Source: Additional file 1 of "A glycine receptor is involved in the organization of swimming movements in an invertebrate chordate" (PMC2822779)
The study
The authors examine how the small nervous system of the tadpole-like larva of the ascidian Ciona intestinalis controls tail movements, using microdissection, drugs, gene suppression and motion analysis, for comparison with vertebrate locomotion.

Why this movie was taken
It is part of the basic description of larval behaviour and of a reduced preparation. It is a compilation of high-speed clips with title cards, in greyscale transmitted light with no fluorescent marker. Hatched larvae from wild-caught adults are shown free-swimming or tethered (the methods describe pinning by head or tail with cactus spines). Some tethered larvae have had the front of the 'head' (with ocellus and otolith) cut away, leaving motor ganglion and tail; these are filmed without and with 100 µM L-glutamate in the bath. Which condition each clip shows must be read from the title cards. The recorder overlay seen in the last frame reads 400 FPS (2.5 ms per recorded frame), 1/2000 s, with a clock in seconds; playback is slowed. No scale bar is visible in the frames supplied.

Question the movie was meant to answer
How do the tails of free and tethered larvae move, and what movement, if any, do larvae without the front of the head make with and without glutamate?

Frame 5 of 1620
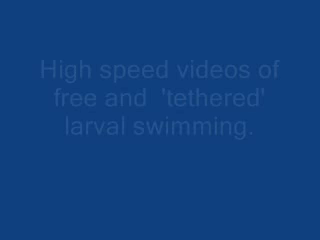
The Ciona larva swims by bending its tail alternately to each side, and this movie will test how much of that rhythm the motor ganglion can make without the front of the brain. From other work, the tail holds a stiff notochord flanked by bands of mononucleate striated muscle cells, about 18 per side, electrically coupled within each band. A dorsal nerve cord runs above the notochord. A few pairs of cholinergic motor neurons in the motor ganglion, at the base of the tail, excite the muscle on their own side, while glycinergic neurons that cross the midline probably help keep the two sides out of phase. Further forward, the sensory vesicle carries the light-sensing ocellus and gravity-sensing otolith, and some of its sensory pathways are glutamatergic.

Cutting away that front part removes these inputs, and bath glutamate may replace some of the lost excitatory drive. Tethering lets tail bending be followed without the body travelling, although it also changes the mechanical load.

No larva is visible yet: the title card announces only "free and 'tethered' larval swimming", so the frame says nothing about the state of the nervous system or muscle. The intact swimming pattern must come first as the reference.

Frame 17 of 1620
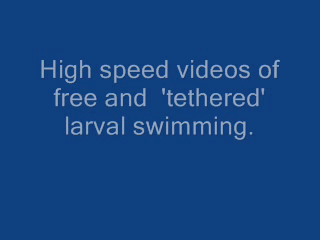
The larva is still out of view: the same title card has only become fully legible, so neither the motor ganglion nor the tail muscle has been sampled yet, and this interval is neither activity nor rest.

The card's stress on high-speed recording does fit the biology to come. In other work on ascidian larvae, the tail beats at tens of cycles per second at its fastest, so one left-right cycle lasts only some tens of milliseconds. If the clips share the 2.5 ms sampling known for one of them, each cycle would be covered by roughly ten or more recorded frames. That should be enough to see which side bends first and whether a bend starts near the motor ganglion and travels toward the tail tip, or whether the whole tail flexes to one side at once.

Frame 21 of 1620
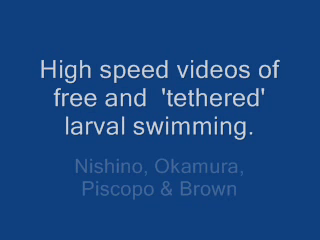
The larva has still not been shown: only the authors' names have been added to the opening card, so the motor ganglion and tail muscle remain unsampled and nothing can be said about their activity.

The pairing of free and tethered animals that the card announces does set up a useful biological comparison. A free larva turns tail bending into thrust, and its head probably recoils against each stroke, whereas a pinned larva must bend against a fixed point. If the left-right alternation looks similar in both, the rhythm is probably set mainly within the nervous system and tolerates the changed load. If frequency or bend shape differs, altered mechanics or sensory feedback from the pin could be responsible, and movement alone would not separate these.

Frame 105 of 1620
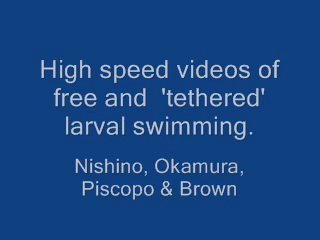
No larva has appeared yet: the opening card stays up and is only now beginning to fade, so this interval records neither swimming nor rest, and the motor ganglion and tail muscle remain unsampled.

When larvae do appear, one limit will matter for reading their movement. The tail shows only the net result of contraction on its two sides, so a straight tail could mean that both muscle bands are silent, that both are pulling equally, or that the tail is simply passing through the midline between strokes. Successive bends to opposite sides would point to alternating motor output, whereas repeated bends to one side, with recoil between them, could come from one muscle band and the elastic notochord alone. That distinction will be most important in the larvae lacking the front of the head, where any movement has to be judged as a true left-right rhythm or as isolated flicks.

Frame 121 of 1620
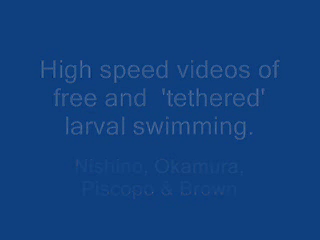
The larva's nervous system and tail muscle remain unsampled: the opening card has almost faded out with no animal behind it, so this interval records neither swimming nor rest.

One point about the muscle is worth having in mind before the first clip. Because the cells of each band are electrically coupled, excitation arriving near the motor ganglion can probably spread along the band, so a bend that travels toward the tail tip would not by itself prove that motor neurons fire in sequence along the tail. Alternation between sides is the better guide to the neural circuit, since the left and right bands are separate and their timing must be coordinated largely by the nervous system.

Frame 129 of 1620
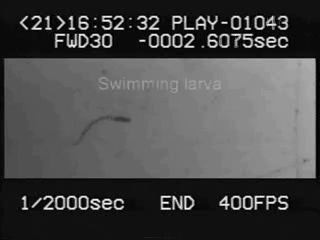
The intact larva is now in view and holds its tail in a strong one-sided bend, so the muscle band on the concave side has probably shortened more than its partner and flexed the notochord. The caption names it a "Swimming larva", and no pin is visible, so this is the free-swimming reference. The short, thick, dark trunk lies at one end, and the thin tail arcs away from it. Curvature is greatest in the front to middle part of the tail, while the rear is straighter and its tip may turn slightly the other way.

That uneven curvature would fit a bend travelling toward the tip, but water drag on the flexible tail end could produce the same shape. One posture cannot separate these, nor show alternation or which anatomical side is contracting. The recorder confirms 400 frames per second here, so the next strokes should be resolved, with this bend as the starting phase.

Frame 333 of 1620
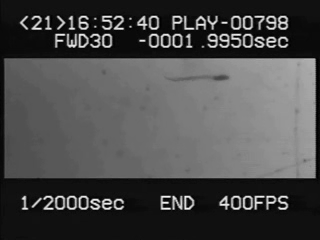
The larva is swimming trunk-first with a regular left-right tail beat, so its two muscle bands are being driven in turn. The starting bend reverses to the opposite side within about 40 ms and returns, and over the clearest part of the run one full cycle takes about 60 ms, or roughly 16 beats per second. The trunk recoils against each stroke, tilting to alternate sides by some tens of degrees. The larva covers about 1.6 body lengths in 0.61 s by the recorder clock.

Between the opposite extremes the tail repeatedly forms an S, with a new bend near the trunk while the old one lies farther back, so bends form at the front and travel toward the tip. Spread of excitation through coupled muscle, as well as drag on the flexible tail, could contribute to that wave. The beat is not uniform: twice the larva looks nearly straight for about 40 to 50 ms. It may have paused, or rolled so that its bends lay out of the viewing plane, which would fit the helical swimming described in ascidian larvae (PMC5140270). It ends nearly straight with only the tip deflected, which could again be a roll, a midline passage or the end of a burst.

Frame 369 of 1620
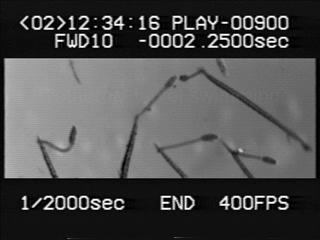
The free larva had not finished its burst: within about 0.09 s it flexes sharply at the tail base, swinging the trunk to nearly a right angle with the tail while making almost no headway. Strong contraction of one muscle band near the motor ganglion, with recoil of the trunk, probably produces this turn. Just before it, the larva looked straight but about a third shorter, so it was probably tilted or bending out of the viewing plane. The straight posture noted earlier may therefore have been a bend seen edge-on, rather than a midline passage or a rest.

The clip then changes to several tethered larvae, with tails fixed to spines and trunks free, so tail bending must now move the trunk. One holds a strong tail curve while the others are nearly straight. That suggests each nervous system runs at its own timing, but a single posture cannot separate rest from mid-stroke, and the trunks are too small to confirm intact sense organs.

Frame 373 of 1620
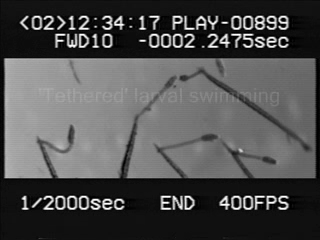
One tethered larva is in the middle of a tail stroke. Over 2.5 ms by the recorder clock, its already strong bend tightens slightly and its free trunk swings inward toward the pinned end of the tail, by about a tenth of a trunk length. The other larvae stay in place, so this small shift is real movement rather than drift of the preparation. The muscle band on the concave side is probably still shortening, with the fixed tail turning that pull into trunk movement, although momentum from earlier contraction could also carry the trunk inward.

The nearly straight larvae could be silent or pausing at a stroke reversal, because 2.5 ms is only a small part of a beat. They do show that neighbours need not move together, which fits each nervous system setting its own timing. The emerging caption calls this "'Tethered' larval swimming", but one continuing bend does not yet show left-right alternation.

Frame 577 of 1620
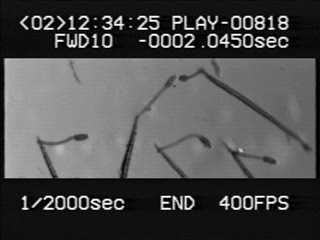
Tethered larvae beat the tail to both sides against the spine, so free travel is not needed for rhythmic two-sided motor output. Over 0.20 s, the larva that was already bent reverses side about every 40 ms, making five alternate bends and ending in a shallow S. One cycle therefore takes about 80 ms, or 12 to 13 beats per second. Each bend forms near the free trunk and moves toward the pinned tail end. Recoil alone would hardly give such deep, repeated bends both ways, so alternating drive to the two muscle bands is the likely cause.

A partly visible larva swings its trunk with a shorter cycle, about 63 ms or 16 per second, so each nervous system sets its own pace. A second clear larva makes only one small tilt to each side, then in the last 10 to 15 ms begins a bend just behind the trunk. Activity starting near the motor ganglion would fit, although the fixed tail end also favours bending there. Three other larvae stay still throughout, longer than two full beats of their neighbours, so they are probably quiescent.

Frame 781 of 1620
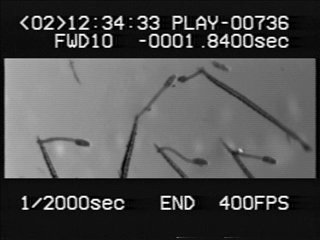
The second tethered larva has gone from a bend confined to the region just behind the trunk into full two-sided swimming, so its motor circuit is probably now driving both muscle bands. Over 0.205 s the first bend unwinds to nearly straight in about 70 ms, with only a faint opposite curve. The tail then flexes deeply to the first side, to the other, and back again, ending in an S with the older bend nearer the fixed tail end and an opposite one behind the trunk. Deep bends to the same side recur about every 80 ms, or 12 to 13 times per second, and move toward the tip.

The first larva flexes to each side again at a similar pace, then stops for about 60 ms, holding one gentle curve with almost no movement. That is too long for a stroke reversal, so its motor drive has probably paused briefly. The partly visible trunk keeps swinging at about 16 cycles per second, while three larvae have stayed essentially still for 0.4 s, further evidence of independent bouts.

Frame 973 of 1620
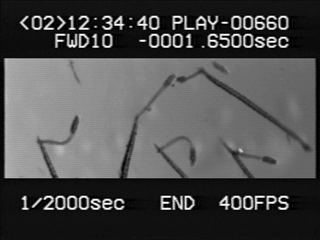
The second larva's motor circuit now holds a steady two-sided rhythm: its tail flexes fully to opposite sides in turn, with same-side bends 65 to 70 ms apart, or about 14 to 15 beats per second. That is slightly faster than its first strokes, so the drive has probably built up. The partly visible trunk swings at about 16 cycles per second throughout. Such repeatability fits regular left-right motor output, probably paced by motor-ganglion neurons, with crossed inhibition plausibly keeping the sides apart. In the second larva each bend appears first behind the trunk and later near the pinned tail end.

The first larva leaves its brief pause within about 15 ms of the start and resumes bending to alternate sides every 40 ms or so, about 12 beats per second, ending strongly flexed. It returns to its earlier pace, so the pause interrupted the rhythm without resetting its rate. Three larvae have been still for about 0.6 s, so tethering neither prevents swimming nor forces it continuously.

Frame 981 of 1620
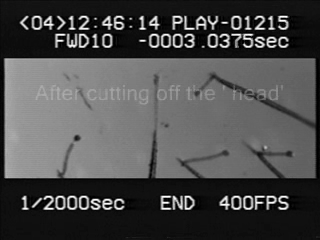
The larvae have now lost the front of the trunk, so any movement from here must come from what remains: the tail and, according to the methods, the motor ganglion at its base. The caption reads "After cutting off the 'head'", and the clear free ends carry a small round stump, roughly a third to two-fifths the length of the earlier trunk. The closely matching spine layout suggests these are the same animals. How long after the cut they were filmed is unknown, because the time of day on the overlay runs with slowed playback rather than with the experiment. The caption does not mention glutamate, so this is probably the untreated condition.

No tail or stump moves detectably, and the tails are straight or gently curved rather than deeply bent. Loss of excitatory drive from the sensory vesicle could silence the motor circuit, as could injury. However, the visible span is under 8 ms, a small part of even a 60 ms beat, so stillness cannot yet be called quiescence. The slight curves could be passive posture or residual muscle tone.

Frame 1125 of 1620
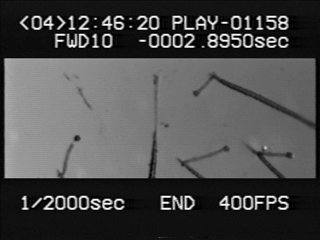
Without the front of the trunk, the larvae show no swimming rhythm: over 0.14 s, about two of the 60 to 80 ms beats of the intact larvae, none of the four clearly visible stumps swings from side to side and no tail bends deeply. A fifth, fainter tail stays straight in line with its spine. The motor circuit is therefore probably idle or below threshold, because it has lost drive from the sensory vesicle or was injured by the cut. Pauses between bouts can last much longer, however: other work reports that the trunk-tail junction alone can produce tail-beating bursts about 20 s apart (cited in PMC9880257).

One larva does move its stump in one direction, by about a tenth of its tail length, slowing steadily as it goes, while its base stays fixed. That is far smaller and slower than a swimming stroke and does not reverse. The decelerating course fits relaxation of residual muscle tone or elastic recoil of the notochord, although weak contraction is possible. Neighbours shift much less, so general bath flow is less likely.

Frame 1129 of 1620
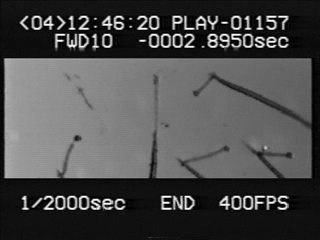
The headless larvae stay quiescent: over this single recorder step of about 2.5 ms, none of the four clear stumps shifts and no tail changes its curve. The small change at the picture's edge is a recording effect. An intact tethered larva in mid-stroke swung its trunk by about a tenth of a trunk length in the same time, so none of these tails appears to be in a comparable fast stroke. The larva whose stump drifted earlier also shows no sudden acceleration, which still fits slow relaxation or recoil better than a muscle twitch.

So short an interval adds little to the 0.14 s of stillness already seen. It also cannot tell whether the motor circuit has lost its excitatory drive or was damaged by the cut. Two-sided bending after glutamate is added would show that the remaining circuit and muscle still work.

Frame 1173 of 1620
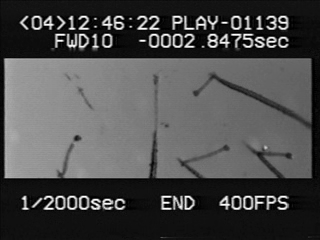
The motor circuit of the headless larvae remains quiet: over 47.5 ms by the recorder clock, none of the four clear stumps swings and no tail bends. One stump may creep very slightly, but by too little to call a contraction. Total stillness is now about 0.19 s, or roughly three of the 60 ms beats suggested for intact larvae.

This stretch is more telling than the earlier ones because the larvae are seen every 7.5 to 10 ms. Even a fast beat near 47 per second, with a cycle of about 21 ms, would show as changing posture, so a rhythm hidden by sparse sampling is unlikely here. Unvarying posture also fits silent muscle bands better than alternating drive, although steady, equal tone on both sides is possible. A long pause between bouts is still not excluded, since three intact larvae stayed still for about 0.6 s. Nor can lost sensory-vesicle drive yet be separated from injury.

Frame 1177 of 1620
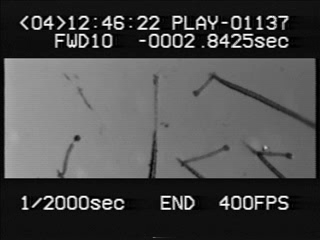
The headless larvae remain quiescent. Over 5 ms by the recorder clock, none of the four clear stumps shifts relative to its spine and no tail changes its curve. The slow creep suspected in one stump does not visibly continue, so it gives no support for a building contraction.

So short a step adds almost nothing to the roughly 0.19 s of stillness already seen, and it rules out only a fast stroke at this moment. Each tail keeps its own slight curve, which probably reflects the resting balance between the notochord's stiffness and the spine holding the tail, with little active pull from either muscle band. Steady low tone could look the same. Whether the motor circuit lacks excitatory drive or was damaged by the cut is still open, as is a long pause between bouts.

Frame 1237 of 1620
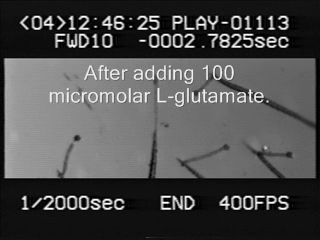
The headless larvae still make no swimming stroke, although the caption now announces "After adding 100 micromolar L-glutamate". The recorder clock runs on through the same recording for 60 ms as the words appear, about one full beat at the intact rate. No clearly visible stump swings and no tail bends. One stump continues its fading drift. Its neighbour dips by about 0.03 of a tail length in roughly 30 ms and partly returns, which may be a feeble twitch or local water movement but is far too small for a stroke.

Because the scene is continuous with the clip captioned only as cut, the words probably introduce the next recording, so this stillness should not be read as a failure of glutamate. Total quiescence is now about 0.25 s, shorter than the intact larvae's 0.6 s pauses and very short against the 20 s between bursts reported elsewhere. Other work finds NMDA-type glutamate receptors widely in the motor ganglion, including motor neurons (PMC11419600). If glutamate there can replace the lost sensory-vesicle drive, two-sided bending should follow; general excitation would more likely produce irregular or one-sided flicks.

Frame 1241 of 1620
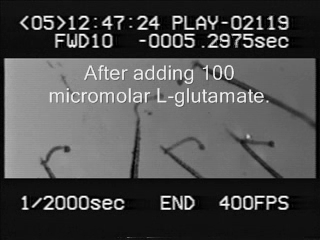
Glutamate may have restored excitatory drive to the motor circuit left in the headless larvae, because two of the five visible tails now hold deep bends of a kind seen in swimming, where all were straight or only gently curved. One, formerly straight in line with its spine, has folded to roughly a right angle. Another bends just behind its stump, close to where the motor ganglion should lie. The spine layout and small stumps indicate the same animals in a new recording, so the previous stillness belonged to the untreated clip. The time since glutamate was added is not shown.

A third tail curves evenly along most of its length, which could be contraction, steady tone or a passive set. The other two keep almost their previous postures and may be silent or between strokes. If the deep bends are active, muscle can still contract after the cut, and its earlier quiet reflected missing drive rather than muscle damage.

The onset fell between recordings, and single postures cannot separate left-right swimming from flicks or sustained one-sided contraction. Disturbance while adding the solution could also contribute.

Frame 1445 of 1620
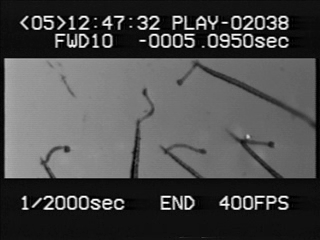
With glutamate in the bath, two headless larvae swim in place, so the tissue left behind, probably the motor ganglion, can generate two-sided motor output without the front of the brain. Over 0.20 s the larva that was folded at the start bends alternately to each side with a cycle of about 44 ms, or 22 to 23 beats per second. The neighbour that was bent just behind its stump reverses with a cycle of about 48 ms, near 21 per second. In both, each bend forms near the stump and moves toward the pinned tail end, the same direction as in the intact tethered larvae. Deep bends both ways point to alternating drive rather than elastic recoil or one-sided flicks.

Both beat faster than the intact tethered larvae, whose cycles lasted 63 to 80 ms. Glutamate may drive the circuit harder, but a tail relieved of the trunk also has less to swing, so load alone could explain it. The evenly curved larva holds its shape throughout, from steady tone or a passive set, and two others also stay still, making bath flow an unlikely cause. Glutamate probably raised excitation above threshold in some larvae only, although spontaneous or disturbance-triggered bouts remain possible.

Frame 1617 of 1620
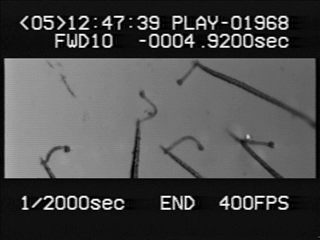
The motor circuit of one headless larva keeps a strikingly regular two-sided rhythm in glutamate, so its probable pacemaker, the motor ganglion, needs no patterned input from the front of the brain. Its tail runs through the same series of S shapes every 44 ms or so, about four times in 0.175 s, which fixes the rate at 22 to 23 beats per second. Bends form near the stump and travel toward the fixed tail end. By spine position this animal stayed still throughout the intact tethered clip, so the rhythm is not simply a bout carried on by an animal already swimming there.

The neighbour repeats about every 48 ms, and its opposite bends, shallow early in this stretch, deepen again later, probably as muscle drive on that side varies. The other three larvae stay still, including the evenly curved one, which had swum when intact. Glutamate therefore appears permissive rather than uniformly effective. The untreated stillness was short and no washout is shown. Because spontaneous bursts about 20 s apart have been reported from the trunk-tail junction alone (cited in PMC9880257), the movie supports glutamate as the trigger without proving it.

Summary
In other work, motor-ganglion neurons excite separate left and right tail muscle bands, which flex a stiff notochord; crossed inhibition probably keeps the sides apart. The free larva swam trunk-first with alternating bends at about 16 beats per second (frames 129-333), then flexed sharply at the tail base and turned (to 369). Across about 0.6 s of tethered recording (frames 373-973), two clearly visible larvae beat their tails both ways at about 12 to 15 per second, one pausing for about 60 ms. A partly visible trunk swung at 16 per second, and three larvae stayed still. After the front of the trunk was removed, no larva made a swimming stroke for about 0.25 s (frames 981-1237), probably because the motor circuit had lost excitatory drive or was between bursts. In a later recording with 100 µM glutamate, two of five headless larvae swam in place across about 0.4 s (frames 1241-1617), at 22 to 23 and about 21 beats per second. The remaining tissue, probably including the motor ganglion, can therefore generate a swimming-like rhythm without the front of the brain.

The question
The movie answers this partly. It clearly shows two-sided tail bending in free (129-333) and tethered larvae (373-973), with bends travelling from the trunk toward the tail tip. Headless larvae make only slight shifts without glutamate (981-1237), whereas two of five beat repeatedly to both sides with it (1241-1617), again from stump to tip. This shows that the front of the head is not required for rhythm. That glutamate triggers it is only supported. Untreated stillness lasted 0.25 s, shorter than the intact larvae's 0.6 s pauses and far shorter than the roughly 20 s between spontaneous bursts reported for the trunk-tail junction (cited in PMC9880257). No washout or mock addition is shown, and the overlay's time of day follows playback, so the delay after cutting or adding glutamate is unknown.

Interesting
1. Judged by spine position, swimming in glutamate does not follow swimming when intact. One larva beat in both conditions, one that was still when intact beat steadily in glutamate, and one that had swum stayed motionless. Fixed differences in excitability between animals therefore do not explain the pattern; chance timing of bouts, variable cuts or uneven glutamate action could. Confidence is fairly good for identity and low for cause. Testing: film many marked larvae for minutes before and after a glutamate dose series.

2. The headless larvae beat faster, at about 21 to 23 per second, than tethered intact ones at about 12 to 16; the one larva active in both rose from about 13.5 to 21. The rates are well measured, but the cause is a guess: stronger drive from glutamate, or a lighter load without the trunk. Testing: record motor neurons or both muscle bands, and load the stump artificially.

3. The evenly curved larva held its bend throughout the glutamate clip, although it was less curved before and had beaten its tail when intact. Sustained one-sided contraction or a passive set could explain it. Confidence is low. Testing: image muscle calcium, then block cholinergic transmission and see whether the tail straightens.

